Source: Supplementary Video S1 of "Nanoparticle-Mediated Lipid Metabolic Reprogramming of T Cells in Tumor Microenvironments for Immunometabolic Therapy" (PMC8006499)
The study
The authors make nanoparticles carrying fenofibrate, a PPAR-alpha-activating drug, coated with anti-CD3 antibody fragments to target T cells. They test how these affect mouse T cell metabolism and behaviour towards tumour cells when glucose is scarce.

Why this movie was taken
It is one of two co-culture recordings, one with untreated T cells and one with nanoparticle-treated T cells; this is most likely the untreated one. T cells came from spleens of B16F10 tumour-bearing mice, were exposed to B16F10 lysate, then kept in low-glucose medium with palmitate. T cells were pre-stained with CellTracker Green CMFDA (green) and B16F10 mouse melanoma cells with CellTracker Red CMTPX (red), mixed at 100 T cells per cancer cell. Single panel, colours over a grey image of the cells; Operetta imaging system. Printed clock 00:00 to 44:56 (hours:minutes; about 45 h). Scale and frame interval not stated.

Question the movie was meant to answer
How do the T cells and melanoma cells behave together over about 45 h, and does the state of the cancer cells change?

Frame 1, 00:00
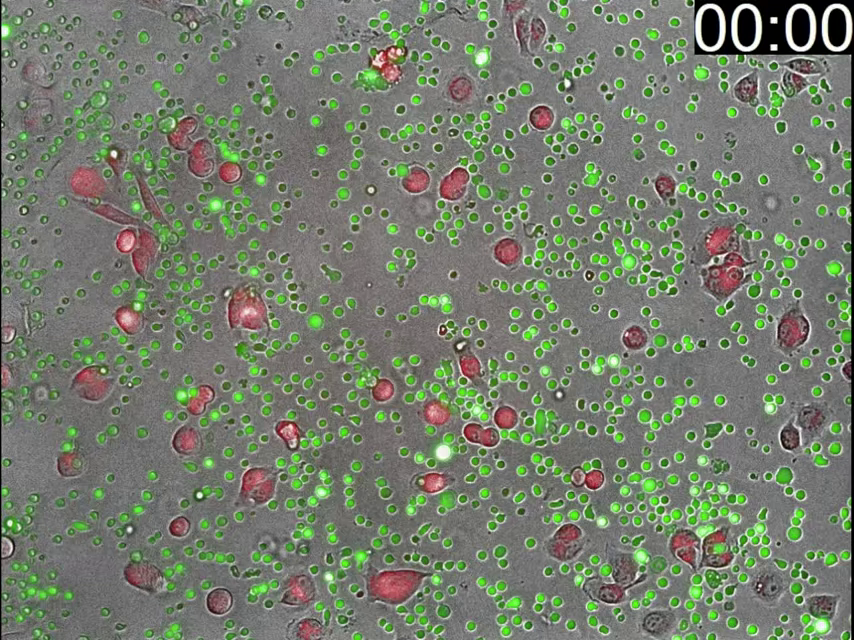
Two cell populations share this dish: mouse splenic T cells, small and loaded with CMFDA, and larger B16F10 melanoma cells loaded with CMTPX. Live cells trap both dyes, so each label marks a cell's origin; it fades with division or leakage and does not directly report activation or killing. A T cell normally crawls over a target, testing its peptide-MHC with the T cell receptor. If recognition is strong enough, it stops, forms a synapse and delivers perforin and granzymes, or signals through Fas ligand or cytokines. That work costs energy, and here glucose is scarce while palmitate is supplied, so T cells probably depend more on fatty acid oxidation, the pathway fenofibrate is meant to boost. This probably untreated culture tests what they achieve without that help.

At time zero T cells outnumber melanoma cells roughly 20 to 1 in this field, well short of the 100 to 1 mixed. Most are round and dispersed; about one in six is elongated, as a crawling cell would be. Some touch melanoma cells, which at this density could be chance. Most melanoma cells are intact and CMTPX-positive: some spread with pointed processes, others round or paired, which could mean incomplete attachment, division or early stress. One, near the top centre, is already broken into CMTPX-bright beads with CMFDA-bright cells at its side. It died before recording began, so handling or T cells could be responsible, and no killing can be inferred yet.

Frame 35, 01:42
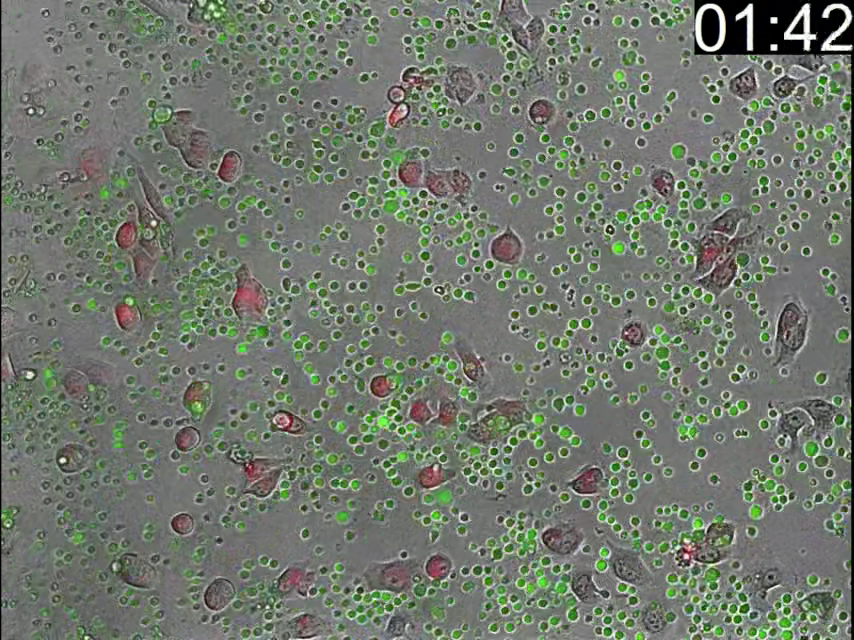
The melanoma cells are dividing as well as attaching and spreading. Two that were single and round at time zero furrow by about 00:24 and become pairs of daughters by 00:35 to 00:47; the daughters then flatten against each other. So some of the rounded shapes at the start were mitotic cells, and some of the pairs were probably fresh daughters. Others put out pointed processes, presumably as integrin adhesions form and actin pushes the edge outward.

One melanoma cell does worse. Between about 00:47 and 01:12, one of two neighbours near the lower right collapses into compact, CMTPX-bright beads, as in apoptotic fragmentation, while the other stays intact. T cells lie close by, so a lethal hit is possible, but pre-existing damage could do the same and no synapse is resolved. The cell already beaded at time zero, near the top centre, separates into smaller bodies.

Most T cells stay round and scattered, with no general gathering on targets. CMFDA signal overlying a few melanoma cells probably marks T cells above or below them, though uptake or dye transfer is possible. Both dyes dim across the field, including in intact cells, so bleaching or dye loss is likelier than widespread death.

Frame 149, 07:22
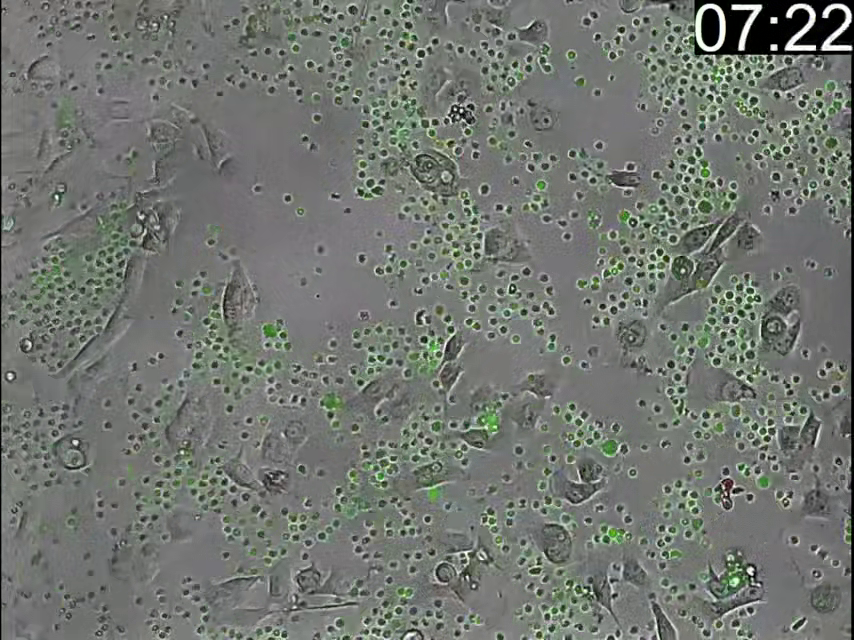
The melanoma cells are winning ground rather than being cleared: most stay intact, flatten further and become elongated or fan-shaped, as adherent cells do when actin-driven protrusions gain traction. At the right, one cell extends a broad, smooth lamella free of T cells, probably sweeping loose neighbours aside.

The T cells lose their even scatter and collect in patches separated by bare areas, including a dense patch beside long melanoma cells at the left. They remain round and mostly do not encircle targets, so displacement, fluid drift or T cell–T cell adhesion explains this better than organised attack.

CMTPX fades from nearly all intact melanoma cells by about 04:30 but persists longer in compact debris, supporting dye loss, thinning of spread cells or bleaching rather than mass death. Near the earlier fragmented cell, CMFDA-positive material clusters over its neighbour from about 06:23. This could be T cell engagement or labelled debris; killing is unproven.

The melanoma cells may also be engulfing other cells. Above the centre, one encloses a round body from about 03:42 and shows nested rings from about 04:58 to 07:22, as in cell-in-cell engulfment, although a large vacuole would look similar.

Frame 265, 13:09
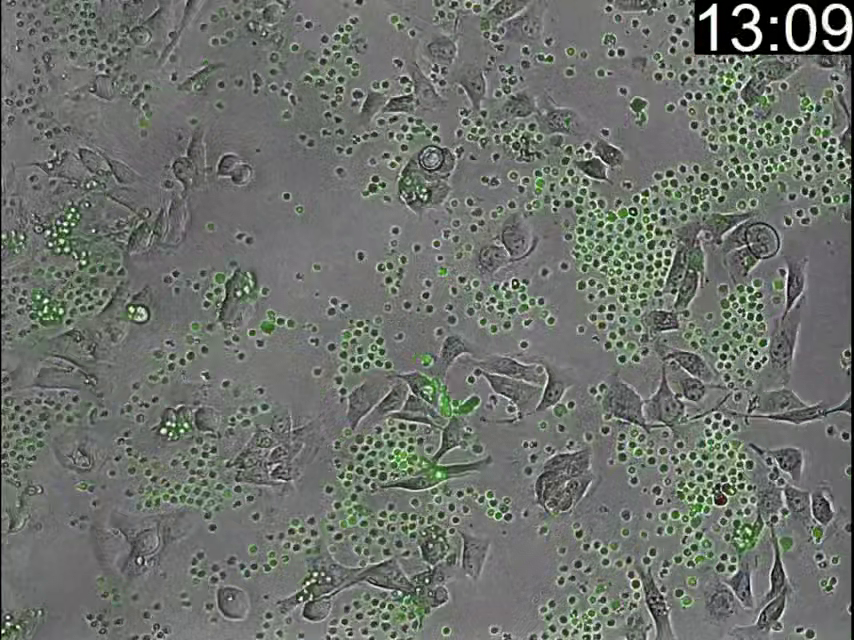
The melanoma cells are still expanding rather than dying, and division contributes directly. At the right edge a flattened cell draws in to a ball with one trailing fibre at about 09:10, is fully round at 09:22, and has become two cells by 09:33 that spread again by 10:10. At 13:09 a rounded cell at the upper left is replaced by a touching pair, which also fits daughter separation, though no chromosomes are resolved.

An unequal round pair at the lower right at 09:22 is harder to read. One member was swollen and CMFDA-bright at 08:53, and a CMFDA-bright fragment then comes away, so the cells may be engulfing or shedding T cell material as well as dividing. Several cells gather there into a tight island by 11:10 and stay together.

The T cells pack into denser rafts between these groups. They remain small and round, without the enlargement or multicellular clusters typical of strongly activated T cells, so melanoma crowding probably helps corral them.

From about 10:15, bright CMFDA-positive granules accumulate over several large cells, especially at the left. These cells may be engulfing dying T cells or their debris; T cells attached on top are the alternative. The similar cluster at the lower right persists without its surroundings breaking up, weakening the killing interpretation. CMTPX remains conspicuous only in the old debris.

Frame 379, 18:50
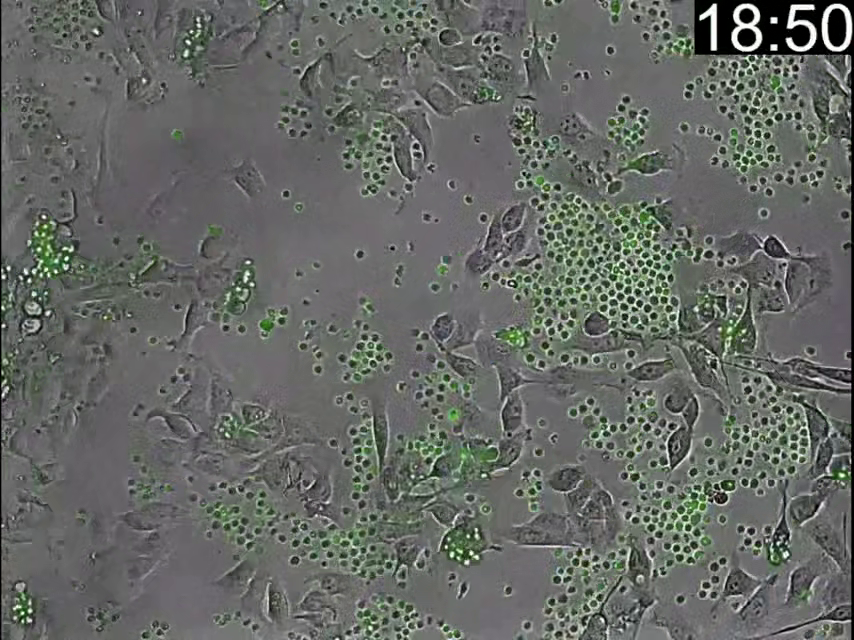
The melanoma cells have become a motile, locally connected population, and the T cells are still not stopping them. At the right, elongated cells repeatedly make and break contacts. They gather into a branching chain between two T cell rafts, most clearly at 17:56, then partly rearrange by 18:50. Such quick shape changes need working actomyosin and adhesion turnover, so these cells are neither dying nor visibly paralysed by contact. The tight island seen earlier loosens into several distinguishable cells, with a small round pair at its edge at 17:56, fitting division and spreading rather than collapse.

The upper T cell raft stays packed and round while melanoma cells move along its edges, suggesting passive confinement more than target search.

The left-hand T cell raft is instead being lost. A large cell full of CMFDA-positive granules lies at its border at about 14:00 and over it by 15:56. The raft's round outlines dwindle through 16:56 and 17:56, and by 18:50 few remain while the granules are massed in a large cell. Focus is soft here, but the granules stay sharp, so the T cells were probably engulfed, dead or alive, though some may have been displaced. Near the centre, a granule cluster shifts along with melanoma cells, and a compact, granule-filled cell stands out below it by 18:50. Attached T cells or contaminating splenic phagocytes remain possible.

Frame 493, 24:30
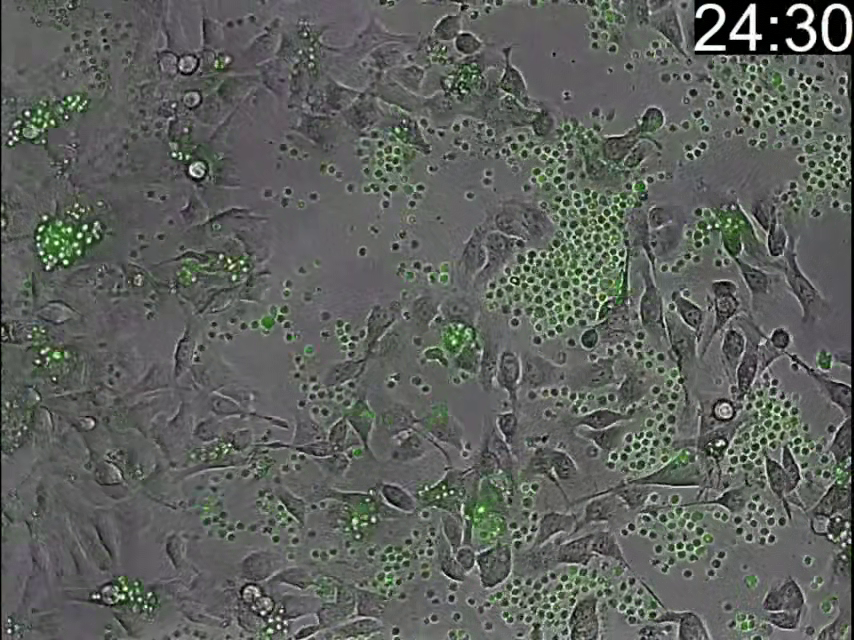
The melanoma population is still gaining ground and reshaping the space left to the T cells. By 24:30 elongated melanoma cells fill much of the lower centre, and others line and press into the side of the upper T cell raft, which has narrowed. Its T cells stay small and round as the boundary shifts, so displacement explains the narrowing better than a search for targets, although some T cells may also be lost.

CMFDA-positive granules now fill more large cells. The compact one at the lower centre spreads out with its granules by 19:43, and other granule clusters travel with moving cells. This favours uptake of T cell material over loose debris, and shows that carrying it does not quickly stop movement. Identity and degradation remain unproven.

A few bright, round, refractile cells appear, mainly at the left and beside old debris at the right by 24:30. They could be dying, detaching or dividing. These remain isolated, with no spreading front of killing.

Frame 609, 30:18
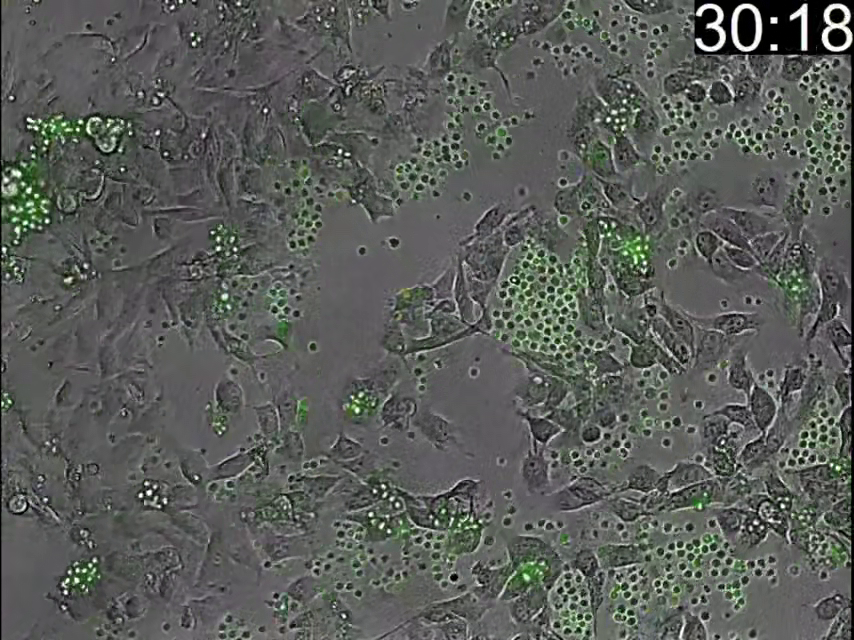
The melanoma cells now surround T cells instead of being surrounded by them. They move into the upper arm of the large T cell raft from about 26:30, then line its left side as well, leaving a smaller, compact island by 28:18 that persists. The enclosed T cells stay small and round, and the melanoma cells bordering them keep elongating and changing neighbours, so contact alone is not provoking visible killing. T cell displacement, loss or uptake could each contribute to the shrinkage.

Melanoma cells also leave much of the lower centre, opening a clearing ringed by intact cells. Little debris remains there, which favours migration and cell–cell adhesion over local death.

A cell rich in CMFDA-positive granules becomes prominent beside the raft by 30:18, consistent with continuing uptake. The round refractile cell near the old debris was probably dividing: it gives way to smaller rounded and angular cells between 24:42 and 25:07, which are flattened by 25:30 with no new fragments. At the left, swollen, vacuole-like bodies appear beside granules from 28:18, suggesting local stress or engulfment rather than spreading death.

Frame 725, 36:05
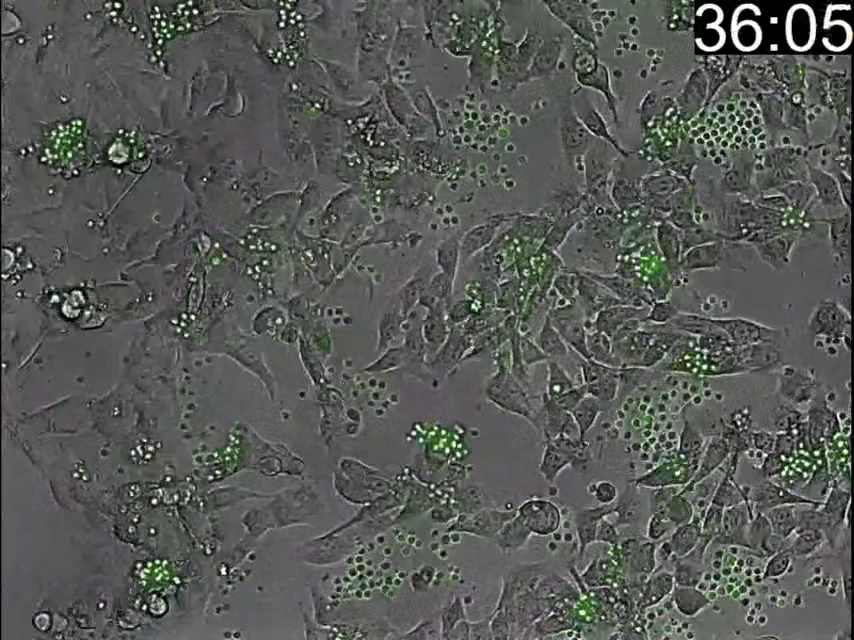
The melanoma cells overrun the enclosed T cell raft, so that island was not a stable refuge. It shrinks by 31:18, loses its packed outlines around 32:17 and by 33:10 gives way to CMFDA-positive granules among melanoma cells, which fill the site by 36:05. A granule-rich cell adjoins the raft as it shrinks, just as one did when the left-hand raft disappeared earlier. Crawling over the T cells or displacing them could remove the raft, but the granules left behind suggest that some T cells died or were engulfed. Neither internalisation nor the order of death and uptake is resolved.

Beside the lost raft, an elongated large cell or group that shows few granules at 32:06 carries many by 33:22, and these have gathered at one side by 35:52. Uptake followed by intracellular transport would fit, though a granule-laden neighbour may have joined it. At the upper right, another raft is squeezed into a smaller, tightly packed island by 36:05, also with a granule-rich cell at its edge.

Swollen refractile bodies persist at the left, with more at the lower left, probably marking local stress or death. Most melanoma cells elsewhere remain spread and motile, without a wave of killing.

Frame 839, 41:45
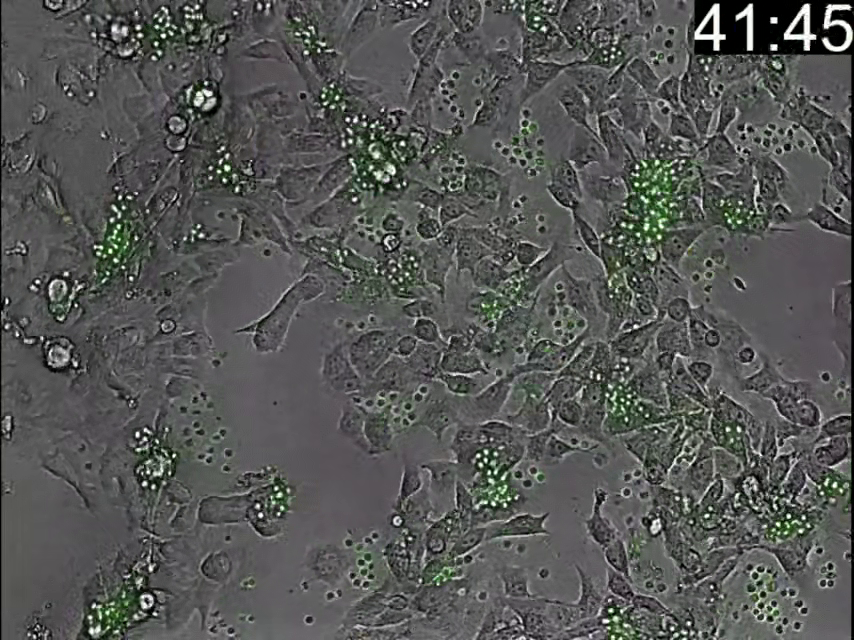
The melanoma culture loses a third T cell raft, at the right of centre, and again a granule-bearing cell is there first. The cell or group with CMFDA-positive granules that lay just above this raft at 36:05 moves against its edge by about 38:00. The raft is still packed at 38:52; by 39:50 granules and melanoma cells overlie it, and by 40:51 nearly all its round outlines are gone. A loaded cell arriving before the T cells vanish strengthens the case for active engulfment, of live or dying T cells, though overcrawling and dispersal could contribute. The squeezed upper-right raft also shrinks beside a granule-rich cell, while its remainder loosens into scattered round cells.

That granule-rich group and another below it converge into one large mass by 41:45. Migration and contact explain this; cell fusion cannot be judged.

Death does occur inside the melanoma sheet. Left of the upper centre, one cell turns into a refractile, blebbing mass at about 39:15 beside a second, beaded body. It condenses through 40:15, and small ringed remnants persist without respreading, as in apoptosis. No T cells are clustered on it, so crowding, nutrient shortage or engulfment stress are as plausible as killing.

Melanoma cells withdraw from a widening clearing left of centre, leaving little debris, which again suggests migration. Swollen bodies persist at the left and appear within an upper granule cluster by 41:45.

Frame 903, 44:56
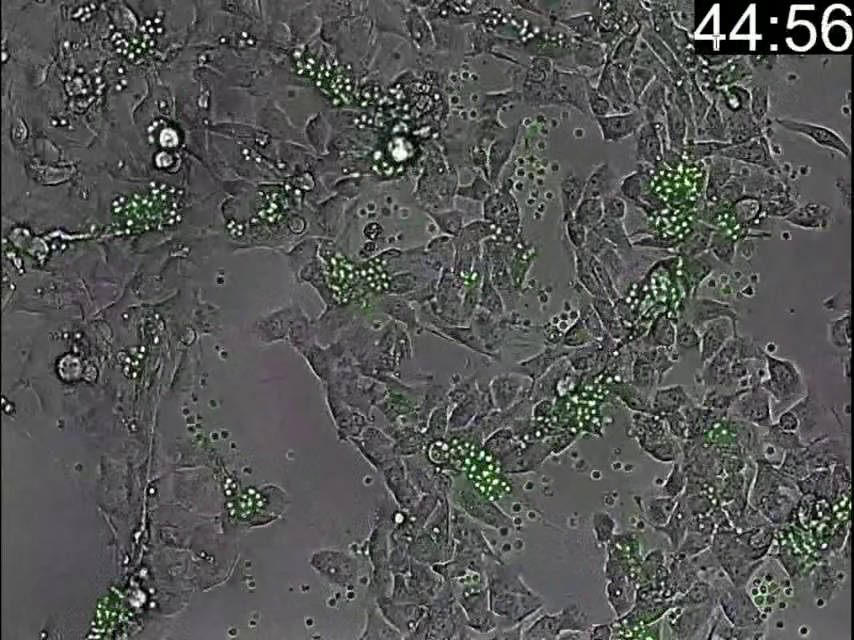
The melanoma cells end the recording spread, motile and in possession of most of the ground, still closing over the remaining T cells. Left of the lower centre, they crowd a T cell raft until only faint CMFDA signal remains among them by 44:56. No conspicuous granule-rich cell replaces it, so overcrawling or displacement may suffice here. The small raft near the centre dwindles to a few round cells, and one at the lower right is hemmed into a tight island.

The large granule-rich mass at the right stretches by 42:51 and parts into two groups by 43:51. The earlier convergence was therefore probably reversible contact rather than stable fusion. The lower group now looks more vacuolated, suggesting stress or processing of engulfed material, though digestion is unproven.

Swollen bodies persist at the left without a spreading zone of melanoma death. Over 45 h, these probably untreated T cells show no visible control of the tumour population; occasional killing cannot be excluded, and attributing failure to lipid metabolism needs the treated culture.

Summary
T cells kill by recognising a target, forming a synapse and delivering lethal signals; melanoma cells survive by adhering, moving and dividing faster than they are lost. Here the melanoma side prevailed. At 00:00 T cells, mostly small and round, outnumbered melanoma cells roughly 20 to 1 in this field. One melanoma cell was already fragmented and another fragmented between about 00:47 and 01:12, causes unresolved, while others spread and two divided within the first 47 minutes. By 07:22 the T cells had gathered into patches, probably corralled by spreading cells or fluid drift. A melanoma cell rounded and split at the right edge at 09:22–09:33, and by 24:30 elongated, motile melanoma cells were far more numerous. T cell rafts disappeared in turn at about 14:00–18:50, 31:18–33:10 and 38:52–40:51, each with a CMFDA granule-rich cell at its edge, probably through uptake of T cells. By 44:56 connected melanoma sheets held most of the cell-covered ground, with few round T cells left. CMTPX faded from intact melanoma cells by about 04:30, so later identification rests on shape.

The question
The movie answers this partly. The cancer cells do change state: from round or partly spread at 00:00 to flattened by 07:22, then elongated and motile by 24:30, and crowded into sheets by 36:05 and 44:56. That is establishment and growth, not progressive death. T cells touch them but mostly stay round, gather in rafts and dwindle, without sustained encirclement or a spreading zone of killing. Isolated deaths occur, including one at about 39:15–40:15 with no T cells clustered on it, and their causes are unassigned. The companion recording contrasts strongly: T cells clump on melanoma cells within about 50 minutes, the clumps grow into large aggregates, and no melanoma sheet forms. This supports reading the present movie as untreated. It starts with about half as many labelled melanoma cells, is one field, and anti-CD3 can itself activate or cross-link T cells, so the difference cannot be credited to fenofibrate alone. Fading dyes, no death marker and no melanoma-only control prevent measuring killing or slowed growth.

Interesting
First, large cells accumulate CMFDA-positive granules from about 10:15, and granules replace three T cell rafts. One granule-rich cell or group moved up to a packed raft before it vanished, as a phagocyte would. Primary melanoma lines can engulf other cells [PMC10453162], but contaminating splenic phagocytes could do the same. Uptake is likely; the eater's identity, and whether its prey is alive, are uncertain. Confocal imaging with a stable melanoma reporter, a macrophage marker, a pH-sensitive T cell dye and an uptake inhibitor would test this.

Second, T cell rafts shrink where melanoma cells press in. Crowding could confine T cells and limit their search, or they may be dying from low glucose, palmitate or poor stimulation. Confinement is fairly convincing; the cause of loss is not. Tracking with a death dye, with and without melanoma cells, glucose or palmitate, would separate these.

Third, some granule-rich cells become vacuolated and swollen bodies appear near others (41:45–44:56). Overloaded cells may be stressed, though engulfed corpses could look similar; confidence is low. Lysosome, lipid-droplet and caspase reporters could distinguish them.

